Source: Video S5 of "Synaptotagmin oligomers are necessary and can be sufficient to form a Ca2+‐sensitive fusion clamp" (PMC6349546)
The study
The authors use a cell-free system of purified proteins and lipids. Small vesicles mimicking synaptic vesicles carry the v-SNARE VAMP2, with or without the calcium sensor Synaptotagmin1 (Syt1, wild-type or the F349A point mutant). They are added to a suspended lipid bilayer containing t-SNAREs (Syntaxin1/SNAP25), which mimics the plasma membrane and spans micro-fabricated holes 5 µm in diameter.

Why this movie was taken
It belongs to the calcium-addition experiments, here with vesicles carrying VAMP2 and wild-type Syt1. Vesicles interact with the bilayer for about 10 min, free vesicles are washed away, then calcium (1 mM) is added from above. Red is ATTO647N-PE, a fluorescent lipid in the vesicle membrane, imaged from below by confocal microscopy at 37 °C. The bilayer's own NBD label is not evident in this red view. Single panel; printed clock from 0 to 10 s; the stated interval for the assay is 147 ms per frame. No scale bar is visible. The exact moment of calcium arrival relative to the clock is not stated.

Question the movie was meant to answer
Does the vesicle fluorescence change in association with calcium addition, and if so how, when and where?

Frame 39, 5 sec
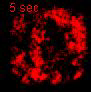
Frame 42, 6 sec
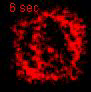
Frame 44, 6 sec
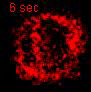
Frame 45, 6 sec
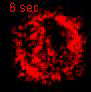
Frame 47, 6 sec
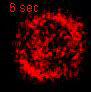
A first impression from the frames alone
Two-stage response: the rim brightens, but the central gap stays dark for about a second and then fills within about 0.3 s. Seen: through frames 39 to 45 the gap stays almost dark beside a strong upper-right band. By frame 47 it carries grainy signal while the band weakens and the left column dissolves, with little gain in total. Established: free lipid in a fluid pore-spanning bilayer should cross such a distance in tenths of a second. Inference: in the first stage most label was not free in the bilayer, and a second event released it. Possibilities are dye brightening or membrane bending first and lipid transfer second, a hemifused or restricted intermediate that opens late, or a membrane that comes into focus in two steps.

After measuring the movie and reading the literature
Vesicle lipid lights the edge before the middle
In one movie of one membrane-covered hole, fluorescent vesicle lipid brightens at the edge first and a dark patch off the centre fills about 1.2 seconds later; the cause of the delay is untested.

Stated first: the tests that would decide the mechanism cannot be run on this material. There is one wild-type calcium movie, one hole, and no bilayer channel, depth record or content dye. The one comparable movie, S6, brightens from inside outward, so rim-first order repeats in 0 of 1.

What is seen. The edge brightens around frames 37-39, beginning at and outside the upper right. The named gap reaches half its final level at frame 46, 1.18 s after the rim. All 12 fitted gap tiles are later than the radial trend of the other tiles. The rise takes about 0.9 s, with limits wide enough to include 0.3 s.

Two stages or one graded rise? Undecided. Usable onsets came from 56 of 147 tiles, and one or two groups describe them equally well. Edge precedes interior, but inside 24 pixels the radial trend disappears. My earlier description of a steady inward spread went too far, and so did the matching of rim loss to interior gain, which depends on the frames chosen.

Mechanism, untested. If everything bright at frames 39-45 were free lipid at the published mobility, the gap would have filled sooner. Much of the label was therefore held, in line with the reader's inference; vesicles that had simply not fused would do this too. A pool fed by the measured rim, with spots fixed, gives a moderate fit at 0.7-1.4 um2/s. The paper's value is 2.2+-0.8, from another dye before vesicles were added. A second release event is thus not required, but the gap is later and sharper than this model, and a straight-line front fits better than a diffusive one.

Focus is a live rival. Of 11 held-out interior spots, 9-11 stood above half contrast before, 6-8 at frames 37-42, and 5 at 45-46, near chance. The pattern largely survives the rim brightening but not the gap filling; fusion, mixing or defocus could each cause that.

Print. The paper reports an end-point and disclaims kinetics; supplementary images could not be opened. The nearest work, PMC7220375, shows lipid leaving single central vesicles after calcium. What remains new is one late-filling patch in one edge-labelled hole: real, unreported, and probably ordinary.

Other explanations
A. Restricted or hemifused state that opens late (reader's second event): 0.2. For: if all label bright at frames 39-45 were free at D 1.4-2.2, the gap would read 76-104 at frames 45-47, against 27-63 seen, so much of it was not freely spreading in the flat membrane; two onset groups fit as well as one; the gap lags its radius. Against: intermediate onsets elsewhere. Undiffused vesicles that have simply not fused predict the same, and there is no content dye. The group's later paper argues against hemifusion for docked unfused vesicles, which is not this state.
B. Focus change or membrane bending: 0.2, raised. For: edge-first order, signal outside the hole that later shrinks, no z or NBD record; interior spots do weaken: held-out spots above half contrast 9-11 of 11 before, 8 at frames 37-38, 6 at 39-40, 8 at 41-42, 7 at 43-44, 5 at 45-46 (chance median 3, 95% 5-6). Against: 8 of 11 at 41-42 with the rim fully bright, and pattern correlation 0.84-0.88 at 37-41. Focus after frame 45 is untested.
C. Asynchronous fusion, edge first and interior later, releasing locally: 0.12 alone. For: interior spots fade from about frame 45, when the gap fills. Calcium crosses 5 um too fast to set the order (established knowledge), so local response would have to differ.
D. Display clipping: 0.03 alone. Assumed floors of 30-150 do not make D 2.2 fit well (R2 0.27-0.36), though they shift the best D.

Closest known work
Nearest, opened (passages): PMC7220375, same group and assay. On calcium, fluorescence falls in the vesicle region and rises in a surrounding annulus; tau about 110 ms; calcium arrives in about 100 ms. Same: lipid dispersing into a 5 um suspended bilayer. Differs: Complexin present, few central vesicles, edge vesicles excluded. Left as new: one hole, edge-rich, in which one dark patch fills about 1.2 s after the rim.
PMC4499801, opened (passages): 1.2 um pore-spanning membranes; lipid D 7.7 um2/s; docked, hemifused and fully fused told apart; stepwise lipid release. Differs: single events, two colours, no such filling in the passages read.
PMC8071798, opened (passages), review: edge vesicles immobile; most fusion on supported parts; diffusion there 2-4 times slower. Fits an edge source; no edge-to-centre filling in the passages read.
PMC4200421, search abstract only: dequenching without fusion.
PMC6349546, source, opened.

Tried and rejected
Free diffusion of all bright label with closed edge: gap fills too early. Pairwise image fits of D: dominated by fixed pattern, not used. Onset v distance to nearest pre-calcium spot: rho 0.14, p 0.30, but partial 0.47 given radius. First spot-contrast test compared 2-frame windows with the 36-frame mean used to pick spots; replaced by held-out windows with a chance level. Smooth inward wave: dropped, no gradient inside 24 px. Conserved rim-to-interior budget: dropped, window-dependent. S6 onset v radius rho 0.51 and v distance from bright cluster 0.54, 87 tiles: inside-out; latest tiles about frames 89-105, median 82.

